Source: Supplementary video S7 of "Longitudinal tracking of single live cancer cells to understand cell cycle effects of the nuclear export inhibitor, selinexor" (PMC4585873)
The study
The authors follow individual living human HT1080 fibrosarcoma cells by time-lapse microscopy, using fluorescent cell cycle indicators (FUCCI), to relate drug treatment to cell cycle stage and cell fate. Well-known drugs are filmed as standards for comparison with selinexor.

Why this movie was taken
It is one of the standards. The cells are treated with 10 µM cisplatin, a platinum drug that binds and cross-links DNA. Red is the mKO2-hCdt1 probe, present in G1-phase; green is the mAG-hGeminin probe, present from S-phase until anaphase; both together (orange to yellow) mark early S-phase. Single panel, fluorescence only, no phase-contrast. The representative cell is in the centre of the field; other cells may be partly visible. Frames are 5 min apart, and the printed clock runs from 0 h to 19 h. No scale is given.

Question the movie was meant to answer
How do the FUCCI signals of a single cell change over time in cisplatin, and what becomes of the cell?

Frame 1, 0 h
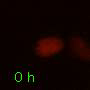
The central HT1080 cell is in G1: its oval nucleus carries mKO2-hCdt1 and no detectable mAG-hGeminin, and a neighbour at the edge of the field shows the same probe more faintly. The two probes report the alternating activity of two ubiquitin ligases. In G1, APC/C-Cdh1 destroys geminin while Cdt1, which helps load the replicative helicase onto origins, is allowed to build up. At S-phase entry, SCF-Skp2 starts to remove the Cdt1 probe and APC/C-Cdh1 is switched off, so geminin accumulates, with both present briefly, until APC/C destroys geminin again at anaphase. Because both probes are nuclear, they outline the nucleus rather than the whole cell.

Cisplatin must enter the cell and exchange its chlorides for water before it cross-links DNA, mainly between neighbouring purines on one strand. In other work such adducts stall replication forks and activate ATR-Chk1 signalling, so a cell treated in G1 often meets its worst trouble in S-phase. The movie tests whether this cell stays in G1, enters S and stalls, divides or dies. A single frame cannot say how far through G1 it is; the modest Cdt1 signal could mean that the probe is still accumulating, or simply low expression.

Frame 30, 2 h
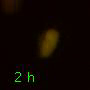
The central cell is leaving G1 and entering S-phase despite the cisplatin. mAG-hGeminin starts to build up in its nucleus within the first half hour and rises steadily, while total mKO2-hCdt1 falls by only about 15%, so both are clearly present together at 2 h. Geminin can only persist once APC/C-Cdh1 is shut off, a step that in other work depends on Emi1 and cyclin E/A-CDK2. The high remaining Cdt1 signal indicates that its destruction has barely begun. The cell was therefore very late in G1 at the start, making the earlier idea that Cdt1 was still accumulating unlikely.

Adducts are probably still forming, and p53-p21 induction usually takes hours, so this cell may already have been committed to replication before a G1 block could develop. The probes report ligase activity, not DNA synthesis, so they cannot show whether forks are already stalling. The nucleus stays intact while it changes shape and turns. One Cdt1-positive neighbour shifts past it, and a second, strongly geminin-positive one lingers at the edge of the field for about an hour, so cells at different cycle stages are meeting the drug.

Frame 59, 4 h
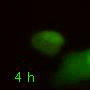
The central cell has passed through early S-phase and is now in the geminin-dominated state, so cisplatin has not stopped this transition. Total mKO2-hCdt1 in its nucleus falls progressively to about 40% of its starting level, while mAG-hGeminin nearly doubles, indicating continued SCF-Skp2 activity with APC/C-Cdh1 held off. As Cdt1 is removed and geminin builds up, cells normally cannot relicense origins. Replication may already be slowing at platinum adducts: in other cells ATR-Chk1 restrains origin firing without reactivating APC/C-Cdh1, so the probe would keep accumulating either way.

The nucleus broadens while one side stays brighter, probably through flattening and uneven thickness or folding as the cell moves; two hours is short for replication alone to explain it. A neighbour migrating past also shifts from mostly Cdt1 towards both probes, so another cell is entering S-phase in the drug. A second, strongly geminin-positive neighbour arrives late; its broad, diffuse signal could mean mitotic release into the cytoplasm or simply out-of-focus glow.

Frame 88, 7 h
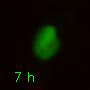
The central cell remains in its S/G2 programme, with APC/C-Cdh1 still inactive. mAG-hGeminin rises steadily from 4 to 7 h while the remaining mKO2-hCdt1 disappears, becoming barely detectable by about 6 h. With destruction switched off, continued synthesis alone would raise geminin, so the increase shows that the cell is still making protein but not that its forks are progressing. About five hours after geminin first became clear, an ordinary S-phase could still be under way, so this is not yet evidence of a cisplatin delay.

Geminin stays confined to a well-bounded nucleus, with no sign of mitotic dispersal or fragmentation. The nucleus turns and lengthens, probably as the motile cell reorients. Its brighter lobe persists for three hours, favouring a lasting thicker or folded region over a passing distortion, although overlap of nucleus and cytoplasm remains possible.

The strongly geminin-positive neighbour behaves differently. Within about 15 minutes its diffuse signal draws into an intensely bright, tapering body that trails a thin, probe-filled process to the central nucleus, and then it moves out of view by about 5 h. The probe therefore fills its cytoplasm, as it does when an untreated cell of this line rounds up for mitosis, so this neighbour was probably entering mitosis in the drug; leakage from a dying cell is less likely but not excluded.

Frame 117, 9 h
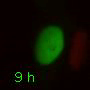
The central cell is still in its S/G2 programme, holding APC/C-Cdh1 off about seven hours after geminin first became clear. mAG-hGeminin stays confined to the nucleus and fills a larger projected area without getting dimmer overall, so the probe is probably still accumulating, though flattening could also change its apparent brightness. The larger nucleus fits growth with DNA content plus spreading, but cannot show that replication is complete. A normal S/G2 could still last this long, so a cisplatin delay remains unproven.

The brighter lobe evens out by about 8 h and a weaker streak returns briefly near 9 h, so the lobe was a reversible fold or thickening, not the lasting feature I favoured earlier. A small dark spot becomes clearer, probably a nucleolus excluding the probe, which would fit an interphase nucleus. Two elongated neighbours pass on opposite sides with only the Cdt1 probe: some cells remain in G1, whether arrested, slow or recently divided.

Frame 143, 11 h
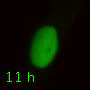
The central cell stays in S/G2 with APC/C-Cdh1 off, now more than nine hours after geminin became clear, and has not entered mitosis. mAG-hGeminin brightens modestly while Cdt1 stays undetectable, and its total in the nucleus rises by about a fifth, so synthesis still outpaces loss; early narrowing of the nucleus could add to the local brightness but not to the total. The dark spot keeps roughly the same place in the nucleus for two hours, strengthening the nucleolus reading; nucleoli normally disassemble as cells enter mitosis, so this and the sharp nuclear boundary argue for interphase.

An untreated cell of the same line filmed in this study took about eight and a half hours from carrying both probes to rounding for mitosis. The wait here has just passed that, so delay is becoming plausible, but one comparison cell does not show it. If it is real, slow forks at platinum adducts or a Chk1-mediated block on CDK1 would look identical here, because geminin stays stable in both.

The elongated neighbour migrates past and out of view with only Cdt1 visible, its signal slightly stronger, consistent with continued G1 or a change in focus.

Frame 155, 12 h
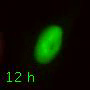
The central cell is still in S/G2 with APC/C-Cdh1 off, about ten hours after geminin became clear, but its nucleus has changed shape quickly. Over roughly half an hour, most steeply in one five-minute step, the nucleus shrinks in projected area by about 15% and its mean mAG-hGeminin brightness rises by about a quarter, then stays high. The total signal rises only about 6%, close to its usual slow climb, so no burst of synthesis has occurred. The nucleus has instead become thicker, probably as the cell partly retracted or was squeezed while moving, putting more probe in each light path. A bright band that shifts along the nucleus before partly evening out fits a passing fold or ridge, as seen before.

Retraction could precede mitotic rounding, but the nucleus remains elongated and sharply bounded, geminin does not spill into the cytoplasm, and the probable nucleolus persists. Mitotic entry is therefore not shown, and a Chk1-restrained G2 or slow S-phase remains possible. A faint Cdt1-positive neighbour arrives at the edge of the field, too incomplete to stage.

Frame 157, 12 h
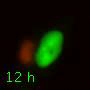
The central cell holds its S/G2 state with APC/C-Cdh1 off, while a neighbour migrates rapidly up to it. In about ten minutes the neighbour's nucleus travels from the edge of the field until only a narrow gap separates it from the central nucleus, slowing in the second half. The cell bodies are probably touching, but cytoplasm is invisible here. The neighbour's nucleus is about half the size of the central one and mainly mKO2-hCdt1-positive, but with a weak mAG-hGeminin signal about three times that of the Cdt1-only neighbours relative to Cdt1. This was already there while the two nuclei were well apart, beyond the reach of the central cell's glow, so it is probably real geminin and the cell is near the G1/S border, as the central cell was at about 1 h. Its motility shows that cisplatin has not broadly disabled these cells.

The central nucleus shifts and narrows slightly, and mAG-hGeminin becomes brighter toward one end. Such quick, uneven change suggests thickening or folding, perhaps from contact or its own movement, rather than new synthesis. The probable nucleolus and sharp nuclear boundary persist, so mitosis has still not begun.

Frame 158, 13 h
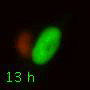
The central cell remains in S/G2 with APC/C-Cdh1 off, nearly eleven hours after geminin became clear. Its nucleus broadens and lengthens slightly while mAG-hGeminin becomes a little dimmer and more even. This supports the earlier reading that much of the recent brightening came from a thicker or folded nucleus, which is now probably flattening again. The dimming is too slight and uneven to indicate geminin destruction, and the nucleus is not rounding up for mitosis. The probable nucleolus is fainter but still discernible, so its lower contrast alone does not signal mitotic entry.

The Cdt1-positive neighbour stops closing in and instead slides alongside, its nucleus moving further than the central one, so stage drift alone cannot explain the shift. Its weak geminin signal keeps the same proportion to Cdt1, neither building up nor fading, consistent with a cell near the G1/S border. The two cells thus hold different cycle states in the same drug, while the cause of the central cell's long wait remains unresolved.

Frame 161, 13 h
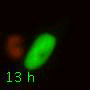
The central cell stays in S/G2 with APC/C-Cdh1 off, about eleven hours after geminin became clear. Over about 15 minutes mAG-hGeminin holds its level within a sharply bounded nucleus, with no Cdt1 returning. The nucleus tilts and narrows slightly, as in a motile interphase cell, rather than rounding for mitosis. The probable nucleolus is distinct again and moves with the nucleus, so its fainter look earlier was not the start of disassembly.

The Cdt1-positive neighbour begins to separate, its nucleus edging away first and the gap widening modestly. Both nuclei then shift together by nearly the same amount in the last five minutes, so that step could be joint movement or a stage shift and says little about either cell's motility. The neighbour's nucleus ends notched on the side facing the central cell, perhaps from bending or a nucleolus, though so faint a signal could mislead. It keeps its weak geminin signal without a clear rise, consistent with a cell still near the G1/S border.

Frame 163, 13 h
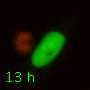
The central cell remains in S/G2 with APC/C-Cdh1 off, and nothing in these ten minutes points to mitotic entry or geminin destruction. mAG-hGeminin becomes slightly dimmer and more even as the nucleus broadens a little. This fits a thick or folded region flattening again, although a small focus change could do the same. The probable nucleolus stays distinct, so the nucleus still looks like an interphase one.

The Cdt1-positive neighbour and the central cell shift together by nearly the same amount in both five-minute steps. A stage shift or joint movement of two touching cells could explain this, so the displacement is weak evidence of active migration, and the neighbour's separation has paused. Its nucleus becomes more compact and the notch shallower, favouring a reversible bend over a fixed feature such as a nucleolus. Its weak geminin signal is unchanged, so it has not moved further into S-phase.

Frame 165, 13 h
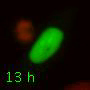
The central cell still holds its S/G2 state with APC/C-Cdh1 off, while its neighbour now migrates away along it. The neighbour's nucleus travels about three times as far as the central one, in both five-minute steps. A shared stage shift cannot explain that difference, so the earlier pause was brief and this cell remains motile in cisplatin. Its mainly mKO2-hCdt1 signal keeps the same weak share of geminin as it leaves, which spill from the central cell would not do, so it probably sits near the G1/S border.

mAG-hGeminin in the central nucleus stays nearly level and becomes slightly more even, with the sharp boundary and probable nucleolus preserved. Nothing suggests mitotic entry or geminin destruction, and the neighbour's departure leaves the nuclear shape largely unchanged, so contact was probably not strongly deforming it.

Another nucleus enters the edge of the field within these ten minutes, carrying only Cdt1, consistent with a further G1 cell, although it is too incomplete to judge its size or whether it is arrested.

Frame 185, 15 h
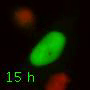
The central cell still holds its S/G2 state with APC/C-Cdh1 off, about 13 hours after geminin became clear. An untreated cell of the same line in this study took about eight and a half hours from both probes to mitotic rounding, so a cisplatin delay now looks probable, although that is a single cell. Total mAG-hGeminin creeps up by about 10% and its distribution evens out slightly, and the probable nucleolus and sharp boundary persist, so mitosis has not begun. Stalled replication and a Chk1-restrained G2 still look alike.

The smaller Cdt1-positive neighbour changes more. Its nucleus first bends and stretches toward the central cell, then over the next hour draws into a compact, soft-edged ball and moves away. The notch vanishes, supporting a reversible bend. The cell may have retracted and rounded up, partly out of focus; nuclear shrinkage before death is possible, but no fragmentation is visible. Its weak geminin keeps a nearly constant ratio to Cdt1 throughout, so in about two and a half hours since arriving it has not advanced as the central cell did over a similar time, and it may be slow or held near the G1/S border.

The other Cdt1-positive cell hovers at the field edge, then moves in quickly at the end, still G1-like and apparently motile.

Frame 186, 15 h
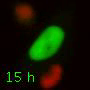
The central cell still holds its S/G2 state with APC/C-Cdh1 off and shows no sign of mitotic entry. mAG-hGeminin stays within a sharply bounded nucleus of nearly the same size and shape. It becomes slightly brighter toward the ends and dimmer around the probable nucleolus, whose outline softens but remains. Such a small, uneven change fits altered nuclear thickness or focus better than new synthesis.

The Cdt1-positive cell that had just entered the field continues to migrate toward the central cell. All three nuclei shift in a similar direction, probably partly from stage movement, but this one travels clearly further, so its own motility must contribute. Now fully visible, its nucleus is strongly bent, with the hollow facing the central cell, perhaps deformed by cytoskeletal forces during movement. It shows no geminin, consistent with G1.

The compact, soft-edged neighbour keeps its Cdt1 signal without fragmenting, so death remains unsupported, though not excluded.

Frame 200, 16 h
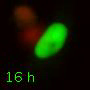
The central cell still holds its S/G2 state with APC/C-Cdh1 off, about 14 hours after geminin became clear, so a cisplatin delay becomes more likely. Its total mAG-hGeminin rises by about 6% in the first half hour and then stops climbing for the first time, while the nucleus barely changes size. The central part brightens most, with the strongest patch toward one end, which fits thickening. The level does not fall, so geminin destruction has not begun. The probable nucleolus and sharp boundary argue against mitotic entry.

The bent, Cdt1-positive neighbour migrates up to one end of this nucleus, then around it to the far side within about an hour. Its nucleus loses its bend, and the signal turns faint and diffuse on contact, then becomes somewhat more compact. It has probably lifted out of focus while rounding or climbing over the central cell; nuclear leakage or Cdt1 loss explains the partial recovery less well. The central nucleus takes on a mixed tint mainly at the end nearest the visitor, and loses it as the visitor moves on, so this is overlapping light, not returning Cdt1.

The other neighbour lengthens and stays blurred, without fragmenting, so death remains unsupported. Its geminin share edges up while Cdt1 weakens, a first hint that it is moving into S-phase.

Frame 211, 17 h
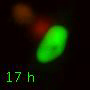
The central cell still holds its S/G2 state with APC/C-Cdh1 off, about 15 hours after geminin became clear, so its probable cisplatin delay lengthens. Total mAG-hGeminin now stays level, gaining only about 1% over nearly an hour after climbing by 6% or more per hour before. Either the cell makes less of the probe or loss now balances synthesis; slight clipping of the brightest patch hides little, because the typical brightness is flat too. Without a fall, APC/C has not switched on. The sharply bounded nucleus and probable nucleolus still argue against mitotic entry, and small shifts of brightness toward one end look like uneven thickness.

The nearest Cdt1-positive neighbour slides along the central nucleus toward that brighter end, moving further than the central cell and in a different direction, so it remains motile. Still blurred, it shows only Cdt1; the faint mixed tint along the adjoining edge of the central nucleus is probably overlapping light.

The more distant neighbour stretches toward this cell, then draws back into a rounder shape without fragmenting. Its geminin share keeps rising as Cdt1 falls, although the neighbour closer to the bright geminin signal shows no such change. Spill from the central cell therefore explains it poorly, and early S-phase entry is likely, though the signal is faint and out of focus.

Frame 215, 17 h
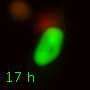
The central cell still holds its S/G2 state with APC/C-Cdh1 off, and its probable cisplatin delay continues. Over about 20 minutes mAG-hGeminin fades slightly at the brighter end of the nucleus and strengthens at the other, becoming more even. This supports uneven, changing thickness over regional loss of the probe. The sharp boundary and distinct probable nucleolus argue against mitotic entry.

The nearest Cdt1-positive neighbour continues around that end of the nucleus, its blurred signal spreading across the tip. It moves opposite to the central nucleus, so a stage shift cannot explain it; it may be spreading or climbing along the larger cell. A faint mixed tint appears in its far part and at the adjoining nuclear tip, more likely overlapping light than geminin build-up or returning Cdt1.

The more distant neighbour moves away, most clearly in the last five minutes, rounder but unfragmented. Its mixed tint persists at greater distance, supporting early S-phase over spill, though it remains out of focus.

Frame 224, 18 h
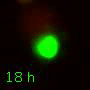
The central cell's long interphase wait ends abruptly in a collapse that most likely marks the start of its death. For about 40 minutes its nucleus only narrows and turns slightly, sharply bounded with its probable nucleolus and with total mAG-hGeminin still level. Then, within one five-minute step while the clock still reads 18 h, the signal becomes a compact, intensely bright ball with a soft halo, about a third smaller in area than the nucleus, and the nucleolus is lost from view.

Such a jump is too fast for new synthesis; retraction and rounding probably stack more probe in the light path. Intact geminin shows APC/C has not driven anaphase destruction. When an untreated cell of this line enters mitosis, geminin spreads through the whole rounded cell and its processes. A cell dying with geminin in another DNA-damaging drug, etoposide, instead draws its signal into a smaller mass, by a similar proportion. This ball resembles the second case, which favours cell shrinkage with nuclear condensation after cisplatin damage. Signal saturation hides internal structure and no fragmentation is visible, so an abnormal mitosis is not ruled out.

The nearest neighbour's Cdt1 signal turns faint and diffuse, perhaps from defocus, while the mixed-probe neighbour nearly leaves view.

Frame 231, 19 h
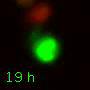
The central cell is probably dying by apoptosis straight from its prolonged S/G2 state, without dividing. Over about 35 minutes the condensed, geminin-bright mass deforms repeatedly: it elongates, becomes indented on one side and then the other, and contracts into a notched, compact shape. Faint mAG-hGeminin lobes appear around it, at one point on several sides, and most then vanish within five to ten minutes. This resembles membrane blebbing, in which actomyosin contraction pushes out cytoplasm, here containing probe that has probably leaked from the nucleus. A cell dying with geminin in etoposide, filmed with phase-contrast in the same study, blebs visibly around a similarly shrunken signal.

Mitotic cells can also bleb, so an abnormal mitosis is not fully excluded, but the bright mass never spreads to fill a rounded cell, no daughters form and geminin shows no anaphase loss. Saturation hides the chromatin and any small decline, and no caspase marker is present. Cisplatin thus let this cell enter S-phase, but it probably died after about 16 hours with geminin, plausibly from unresolved replication damage. In another cisplatin-treated line, most deaths likewise came in interphase without mitotic entry (PMC5029634).

The nearest neighbour's Cdt1 signal sharpens and brightens as it moves away, supporting earlier defocus over probe loss.

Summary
FUCCI reports two alternating degradation systems: APC/C-Cdh1 removes geminin in G1, while SCF-Skp2 removes the Cdt1 probe from S-phase entry. In 10 µM cisplatin, the central HT1080 cell starts very late in G1 with mKO2-hCdt1 alone (0 h). Geminin begins to rise within the first half hour, and by 2 h the cell carries both probes, so it enters S-phase in the drug. Geminin dominates by 4 h, with about 40% of the Cdt1 probe left, and Cdt1 is barely detectable by about 6 h.

APC/C-Cdh1 then stays off for many hours. Geminin accumulates at a nearly steady rate in a large, sharply bounded nucleus until about 16 h, then levels off without falling for the last two and a half hours before collapse. A probable nucleolus is clear from about 9 h until late in the 18 h period. About 16 hours with geminin is roughly twice the eight and a half hours an untreated cell of this line took from both probes to mitosis, plausibly because platinum adducts stall forks and sustain ATR-Chk1 signalling; neither is reported here.

While the clock still reads 18 h, the signal collapses within five minutes into a very bright mass about a third smaller than the nucleus. Through 19 h this mass deforms and puts out short-lived faint lobes. Neighbours keep migrating nearby in different states: Cdt1 only, both probes, and near 5 h one whose geminin fills its cytoplasm, probably entering mitosis.

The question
The central cell goes from Cdt1 alone (0 h) through both probes (2 h) to geminin alone, and keeps geminin to the end (11, 13, 16 and 19 h frames). It never loses geminin as at anaphase, returns to G1 or forms daughters. Its most probable fate is death from prolonged S/G2, as the authors' legend also states, and probably by apoptosis, supported by the shrunken, notched mass and bleb-like lobes at 19 h. An etoposide-treated cell in the same study dies with the same kind of shrinkage and blebbing, whereas untreated mitosis spreads geminin through the whole cell.

The movie answers the signal part clearly and the fate part fairly well. Saturation hides the chromatin, the cell body is invisible, no caspase marker is present and filming stops soon after collapse, so the mode of death is inferred. With one treated and one untreated cell compared, neither the delay nor the death can be firmly attributed to cisplatin.

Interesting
First, the central cell keeps its nuclear boundary and probable nucleolus until an abrupt collapse, while geminin stops accumulating about two and a half hours earlier. The levelling could mark failing protein synthesis in a cell already committed to die, or a normal balance of synthesis and loss; the collapse could be a switch-like commitment to apoptosis, for which p53 is one candidate, since cisplatin apoptosis in HT1080 is p53-dependent (PMC9456506). I am fairly confident of death, less so of what the levelling means. A caspase-3 reporter, H2B label and unsaturated imaging would separate these, and Chk1 or Wee1 inhibition would test whether checkpoint restraint shapes the timing.

Second, neighbours differ late in the movie. One shows only Cdt1, while another carries a small, constant share of geminin from about 13 to 16 h and then shifts slowly toward S-phase, far more slowly than the central cell did. Cell cycle position when the drug arrived, or differing p53-p21 responses, could explain this. I am confident of the difference, not its cause, because their histories are unseen. Whole-field lineage tracking with a p21 reporter and EdU would test it.

Third, mean geminin brightness rises by about a quarter within half an hour near 12 h as the nucleus shrinks in area, yet its total rises only about 6%. Changing nuclear thickness during migration is the likely cause, and I am fairly confident. Confocal stacks with a stable nuclear marker, with and without myosin II inhibition, would test it.

